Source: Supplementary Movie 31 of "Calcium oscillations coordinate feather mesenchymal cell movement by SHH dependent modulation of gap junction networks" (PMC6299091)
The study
The authors culture pieces of embryonic chicken dorsal skin, where feather buds grow out, and ask how calcium channels, gap junctions and signalling molecules relate to the movement of mesenchymal cells (the cells inside the bud, beneath the epithelium).

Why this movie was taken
It is one of a set tracking nuclei in control and drug-treated buds. This skin (Hamburger & Hamilton stage 34) was treated with PMA, which activates PKC and is used here as a gap junction inhibitor; dose in this movie not stated. Green in the top panels is histone H2B-GFP, marking nuclei. Top left: original recording. Top right: mesenchyme only, segmented out. Bottom left: mesenchymal cell trajectories, with green dots for tracked nuclei and line colours for time. 3D rendering; z-stacks about every 3 min; clock (h:min:s) runs from 00:00:00 to 09:15:41. Scale bar 50 µm. Which side is anterior is not labelled.

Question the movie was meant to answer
How do mesenchymal cells move in a feather bud under PMA, and does the bud's shape change?

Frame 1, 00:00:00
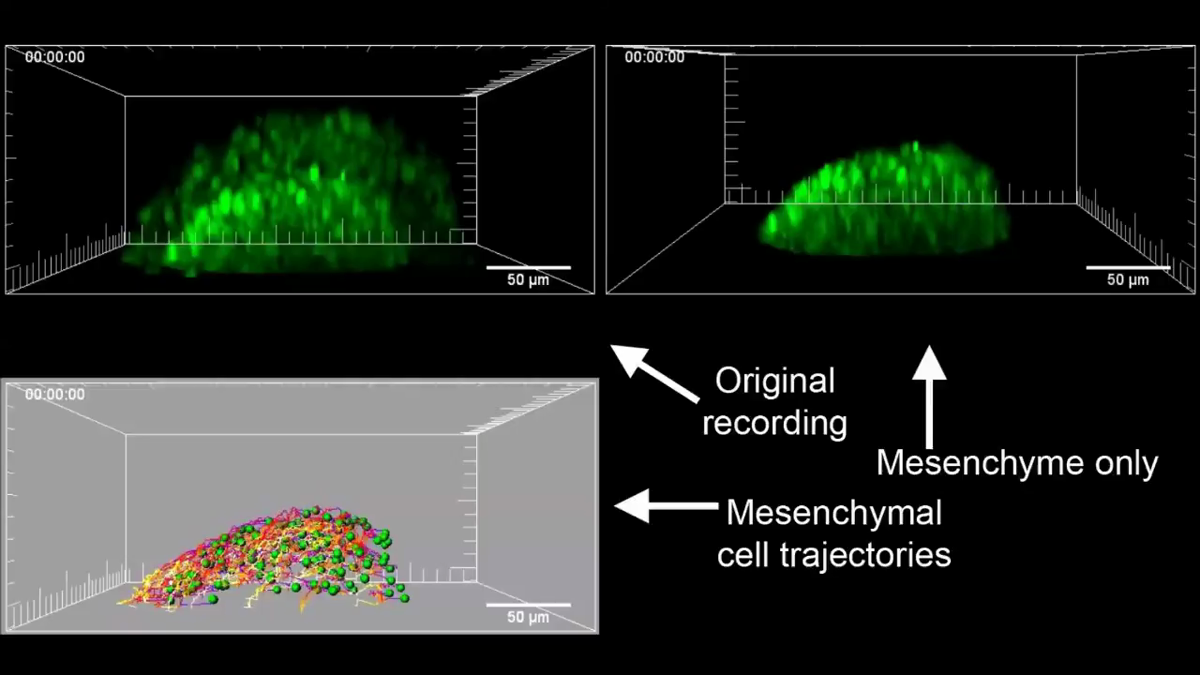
A feather bud is a mound of skin in which an epithelial sheet covers a core of packed mesenchyme, and it lengthens as the two layers signal to each other. In normal buds, work elsewhere shows that an initially near-symmetric dome acquires anterior–posterior polarity and elongates, with directed movement of mesenchymal cells contributing alongside proliferation. Gap junctions, channels built from connexins, could couple these cells so that calcium changes and movement are coordinated. PMA probes this: PKC activation can close connexin channels, but it also affects adhesion, the cytoskeleton and proliferation, so any effect won't be specific to coupling.

At the start, this bud is already a raised dome roughly 200 µm across. H2B-GFP nuclei form an outer epithelial cap over a denser mesenchymal core, which segmentation isolates as a lower mound. The core is lopsided, sloping gently down one flank and dropping steeply on the other, but whether that slope faces anterior is unknown. Nuclei differ in brightness, probably from uneven reporter expression and imaging depth rather than cell activity. The tracks appear already drawn at time zero and reach down the gentle flank beyond most marked nuclei, so they probably preview later movement; none has yet been seen.

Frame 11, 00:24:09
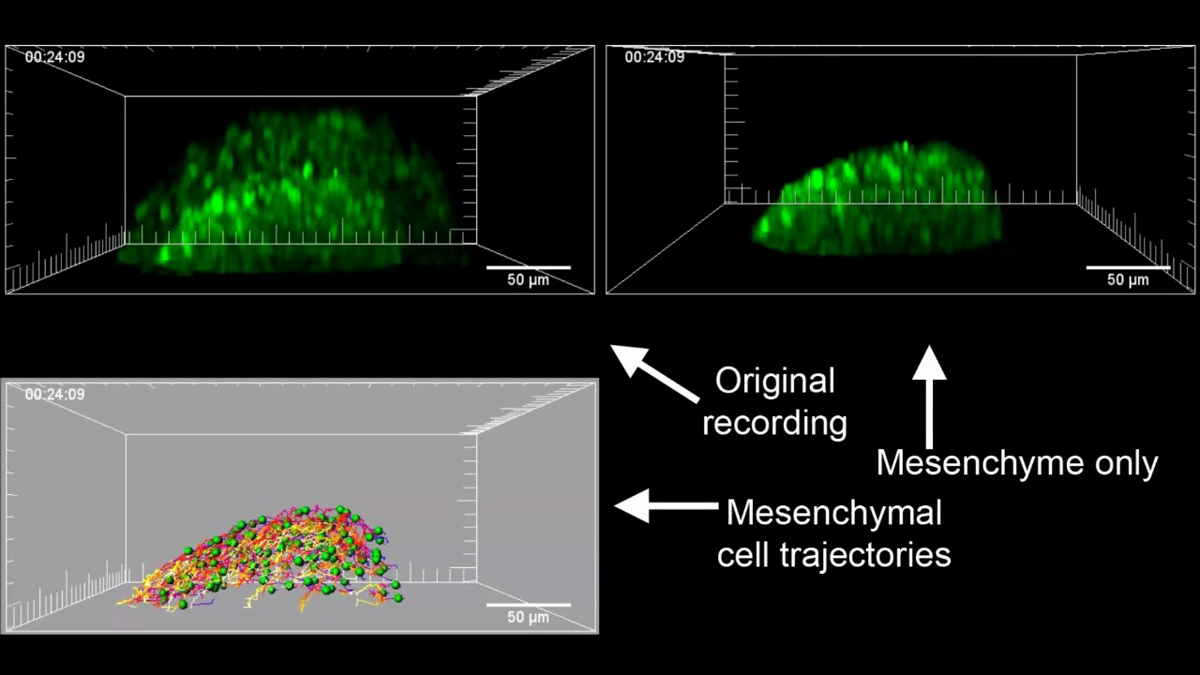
Over these first 24 minutes the mesenchyme shifts a few micrometres toward the gently sloping flank, mostly as one body. Recognisable bright nuclei, including the one near the foot of that flank, keep roughly the same neighbours, and both edges of the core shift the same way by a similar amount. The tracked nuclei on the steep side have left short stretches of track behind them, supporting the idea that the full paths were drawn in advance.

The epithelial nuclei shift the same way, so much of this displacement could be the explant settling or drifting rather than cells crawling. Slow tissue flow remains possible; active migration would show more clearly as nuclei changing neighbours or outpacing the epithelium. The dome neither rises nor lengthens measurably. In other cells PKC activation can close connexin channels within minutes, but when PMA was added here is unknown, and without a control this early stability can't be credited to lost coupling.

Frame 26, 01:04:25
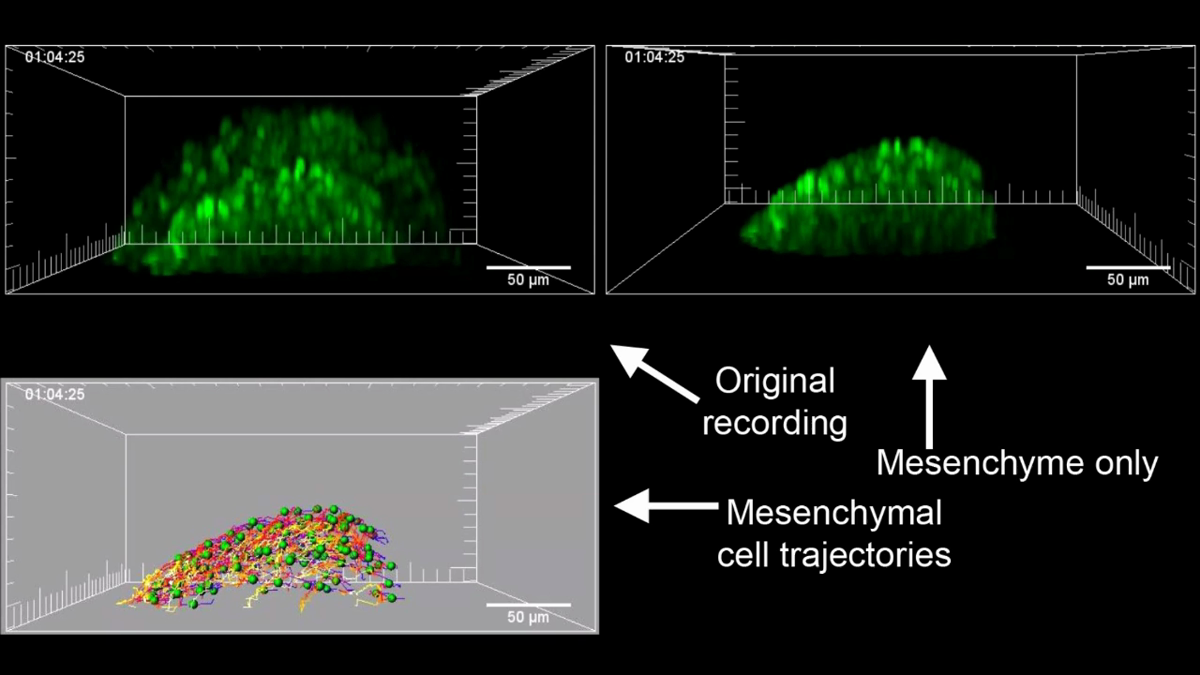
The mesenchyme keeps moving toward the gently sloping flank, still mainly as a packed collective. Bright nuclei at the crest and along that flank advance roughly 4–6 µm in 40 minutes without overtaking one another, and the tracked nuclei move further along their paths, leaving longer spent tracks on the steep side. The foot of the core advances 6–7 µm while the steep edge follows by about 4 µm, so the core may be spreading slightly as well as shifting. That hints at tissue flow or cell rearrangement, but the foot is a weak landmark because its bright nucleus dims, probably as it leaves the well-imaged volume.

Epithelial nuclei on both flanks and at the summit shift the same way by 4–5 µm, so shared drift can account for nearly all of the motion. The steep shoulder looks a little more rounded, yet the epithelial summit rises by no more than about 1 µm, so there is no sign of outgrowth. Coherent movement under PMA doesn't show that gap junctions are unnecessary: adhesion or matrix could carry neighbours together, and coupling isn't measured here.

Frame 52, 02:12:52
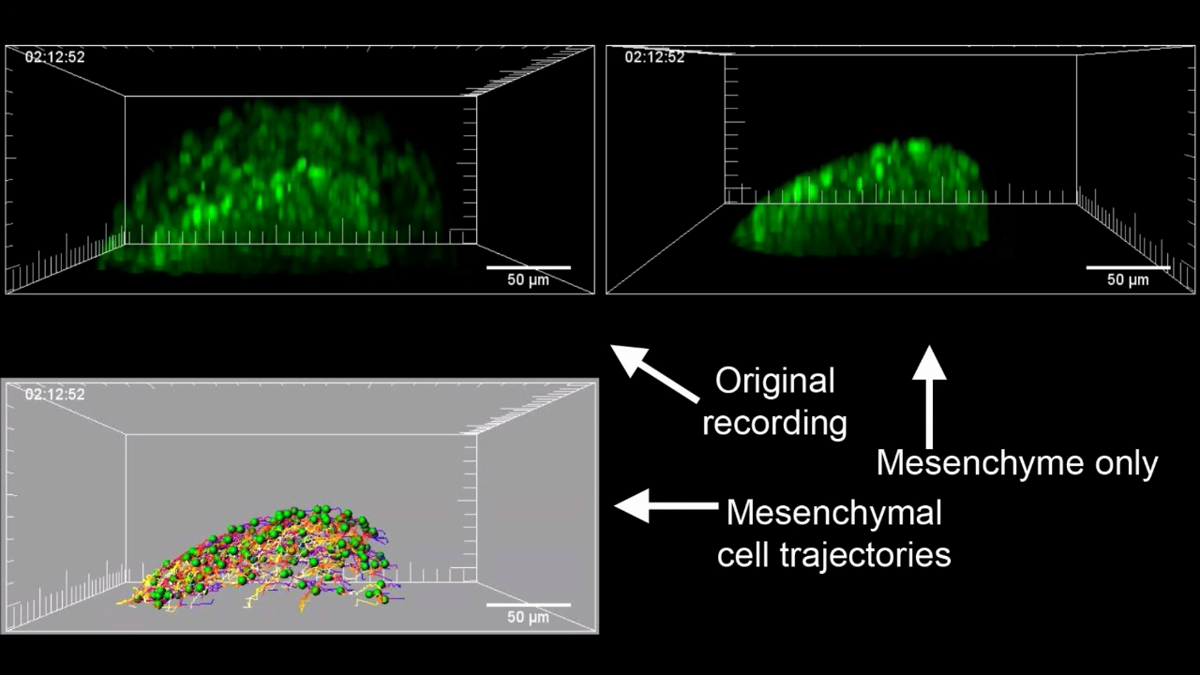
The bud's two layers now start to move separately: the mesenchymal core keeps creeping toward the gentle flank, while the epithelium no longer travels with it. Nuclei in the upper core advance about 3–4 µm in 68 minutes and those near the foot about 7 µm, while the steep side follows by 3–4 µm and the crest stays level. The pace is slower than before, but the larger advance near the foot supports the earlier hint that the core is spreading down its gentle flank. That could be cells shearing past one another, though changing brightness makes the crest nuclei hard to follow individually.

Across the cap, nuclei make almost no net sideways progress. Those over the gentle flank rise about 5 µm, the summit sits 2–3 µm higher, and the steep side sinks slightly. Drift would carry both layers together, so it no longer explains the core's movement. A rolling of the whole bud would also lift the gentle side of the core, and its nuclei show no such rise. The epithelium is therefore probably beginning to slide or expand over the core, but there is still no clear bud elongation under PMA.

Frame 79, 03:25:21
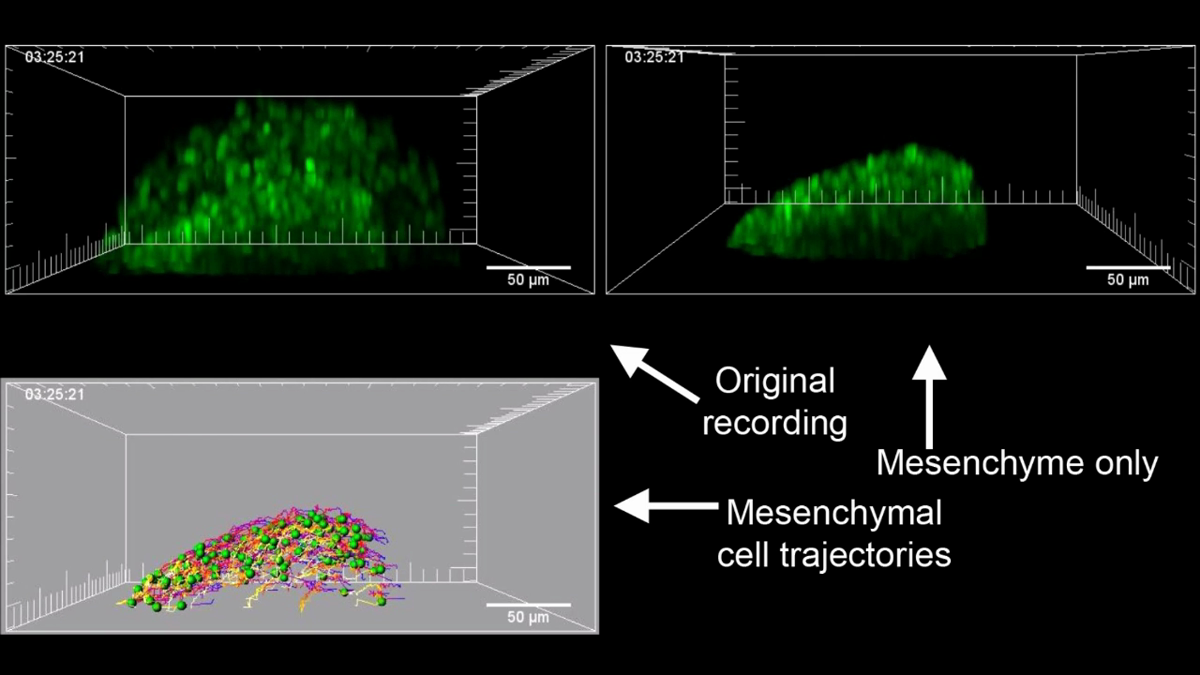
The epithelium now slides toward the steep side while the mesenchymal core keeps creeping the other way and begins to settle. Cap nuclei over the gentle flank and at the summit travel about 4 µm toward the steep side, and those on the steep flank descend about 5 µm, so the sheet is passing over the core rather than simply lifting away. Nuclei in the upper core move 3–4 µm toward the gentle flank and sink about 3 µm, the crest drops by a similar amount, and the upper gentle slope sags, leaving a narrower peak. Several tracked nuclei near the crest now lie below stretches of path they have already covered, which supports real descent, although the core has also dimmed and that would lower its apparent surface.

Opposed movement can't be drift of the whole explant. Rolling of the bud as one solid body fits poorly too, because the cap turns over the core while the core hardly turns. Epithelial growth, tension or crawling could move the sheet, and mesenchymal traction could pull against it, but neither is measured. Fewer tracked nuclei remain at the base, perhaps because they left the imaged depth. Under PMA the core is flattening rather than elongating, though without a control that can't be assigned to lost coupling.

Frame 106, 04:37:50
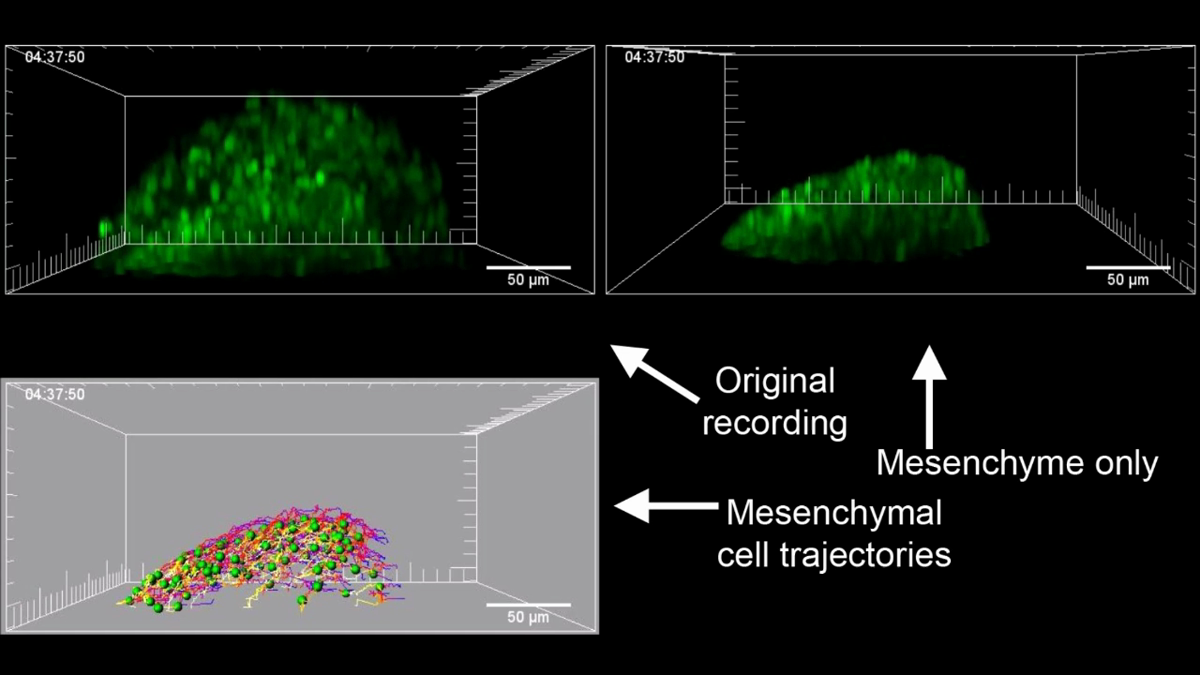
The epithelium and mesenchyme keep sliding in opposite directions, and the core flattens as they do. Cap nuclei over the gentle flank and summit move another 4–5 µm toward the steep side and rise 2–3 µm, while those on the steep flank move 1–2 µm the same way and sink slightly. Nuclei in the upper core shift about 5 µm toward the gentle flank. The core's crest sinks about 4 µm, its foot advances about 3 µm, and the base of its steep side edges outward by 1–2 µm, so it is also spreading at its base, although a segmentation boundary around dimming nuclei could contribute there. The upper steep shoulder moves inward, so that face now leans.

One bright nucleus, probably epithelial because the segmented core lacks it, travels about 5 µm toward the steep side, mostly early, then drops about 7 µm, mostly in the last half hour. Its sideways travel matches the rest of the cap, so it is being carried by the sheet, whereas the late drop is local.

Shear between the layers needs slip or deformation near the basement membrane, which isn't labelled. Under PMA the layers move independently, but the core isn't building an elongated axis; this movie alone can't say whether lost coupling is responsible.

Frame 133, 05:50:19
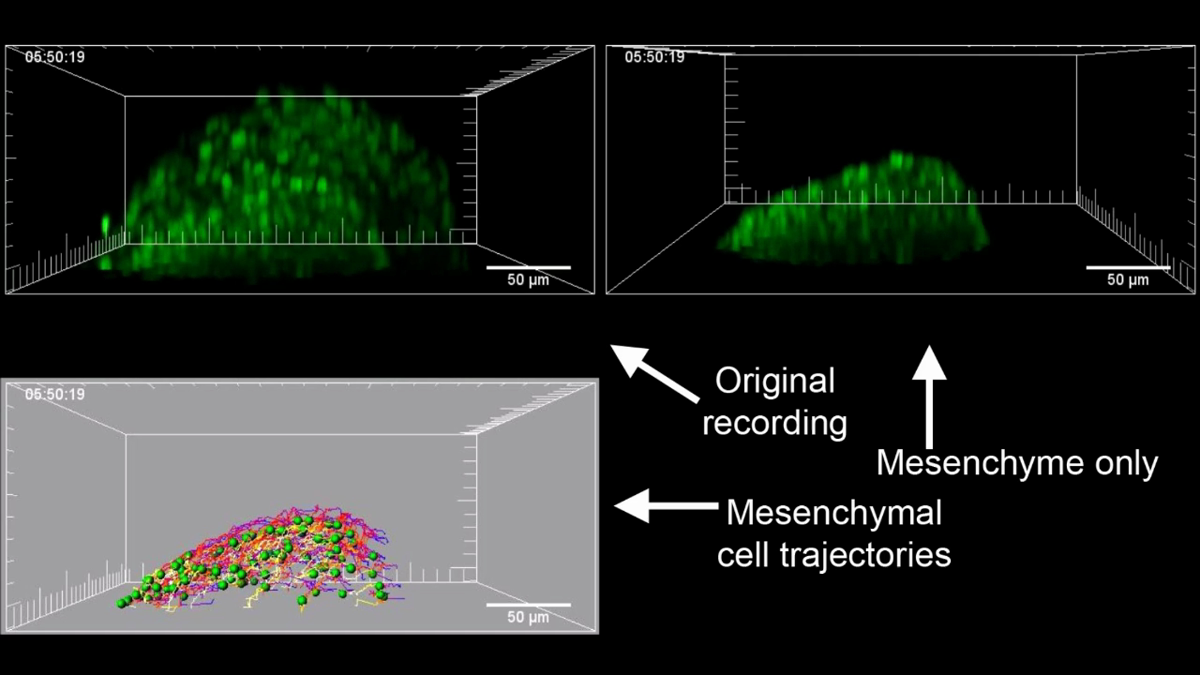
The whole epithelial cap now slides toward the steep side as one sheet, while the mesenchymal core beneath it slows. Cap nuclei on the gentle flank, at the summit and on the steep flank all travel 4–5 µm that way. Those on the gentle flank and summit also rise 3–4 µm, and the summit outline gains about 5 µm, whereas the steep flank stays level. The bud is thus growing taller by movement of the sheet, not by its core pushing up. An isolated bright nucleus outside the gentle side of the cap shifts little more than 1 µm sideways, which argues against whole-explant drift.

Nuclei in the upper core move only about 2 µm toward the gentle flank and sink about as much. The foot advances 2–3 µm, the crest has almost stopped sinking and the steep base barely moves, so flattening is slowing.

The bright nucleus followed earlier descends about 4 µm more, mostly early, with only 1–2 µm of further sideways travel. It therefore lags behind the sheet around it, perhaps because it lies deeper, near the boundary between the layers. Epithelial tension or growth could drive the cap, but neither is measured. Under PMA the bud becomes taller without its mesenchyme rising to form an elongated axis.

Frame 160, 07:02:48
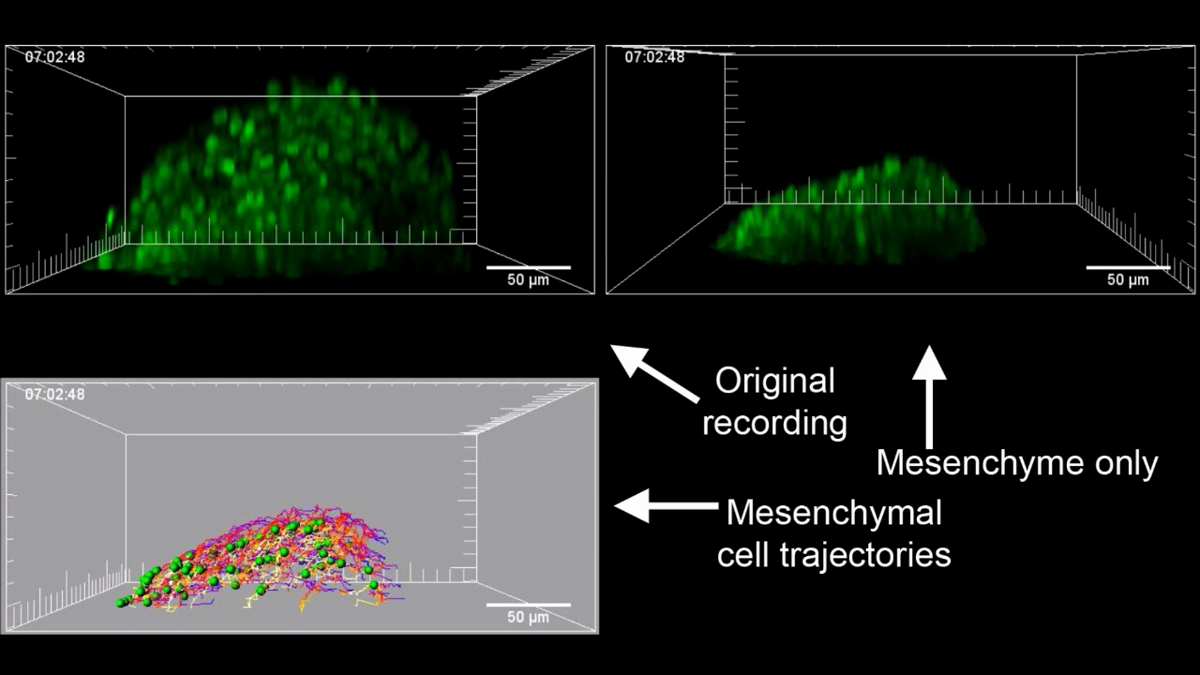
The bud's two layers keep shearing past each other and separating vertically. Cap nuclei over the gentle flank and summit move about 4–5 µm toward the steep side and rise 4–5 µm, faster late in the interval, and the summit outline gains about 6 µm; the steep flank of the cap moves only about 1 µm. Beneath it, nuclei in the upper core travel about 5 µm the other way, toward the gentle flank, and sink slightly.

The core's crest sinks 2–3 µm and its steep shoulder rounds off and draws inward by about 3 µm, while its foot creeps outward by only 1–2 µm. Mesenchyme is therefore shifting across the core rather than pouring out at its foot. What is probably the same bright nucleus that was descending now rises about 3 µm, so its earlier descent is partly undone and was probably local flow rather than sustained migration. The isolated nucleus outside the cap tilts and moves 3–4 µm up and inward with the nearby epithelium, so it isn't a fixed reference for drift; the opposed layers still rule out simple translation.

Fewer tracked nuclei remain, probably because dimming breaks tracking, and dimming could exaggerate the core's sinking. Under PMA the bud grows taller without visible mesenchymal elongation; the role of coupling remains unresolved.

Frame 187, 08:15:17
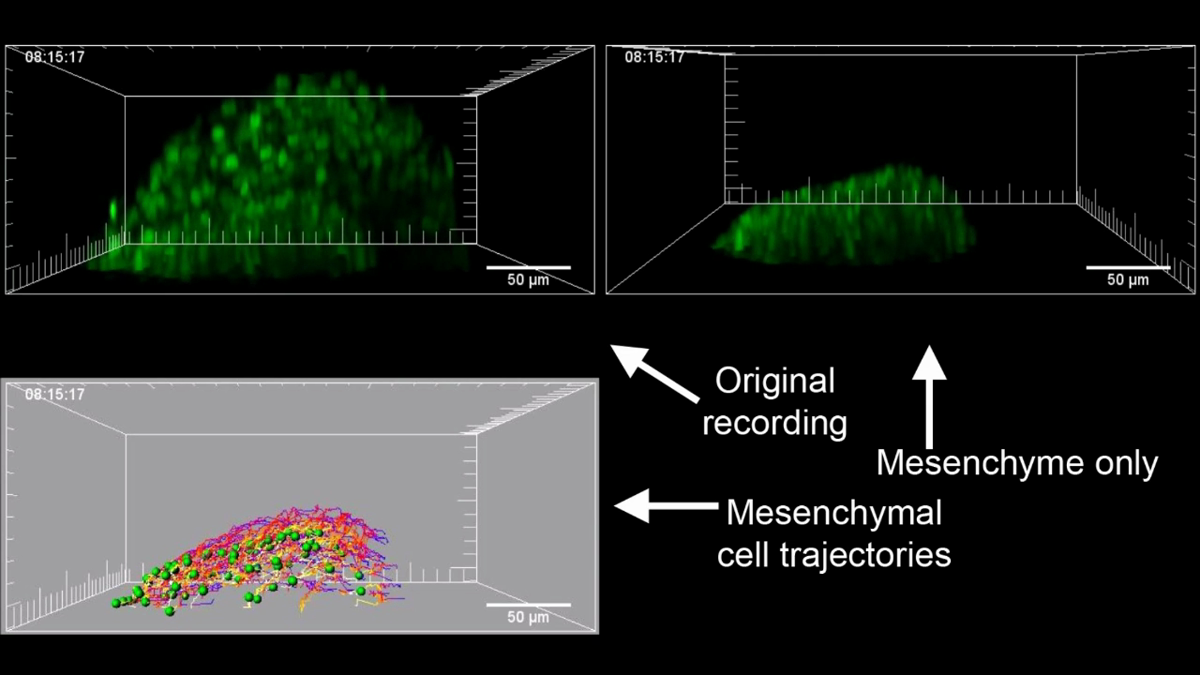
The mesenchymal core now moves faster toward its gentle flank and sinks, with its steep side catching up on its foot. Nuclei in the upper core travel about 5 µm and drop about 4 µm, and those on the steep side travel about 6–7 µm, but nuclei near the foot advance only 2–3 µm. The core is therefore being shortened as well as displaced, perhaps by compaction or by flow along the viewing direction. The outline agrees: its crest sinks about 6 µm and its steep base draws inward by about 5 µm. Tracked nuclei near the crest also lie lower and one near the steep base sits further in, so the movement is real, although the dimming steep side would exaggerate the retreat.

The epithelium still moves the opposite way. Cap nuclei over the gentle flank rise 4–6 µm and most shift toward the steep side, by about 4 µm, keeping their neighbours, as expected of a sheet deforming together. The isolated nucleus also rises about 4 µm, so some upward shift may be shared. The summit gains 2–3 µm by about 07:39, then stays level with a flat, cut-off top, probably because it has reached the upper limit of the imaged volume. Under PMA, mesenchymal cells still move without building an elongated axis.

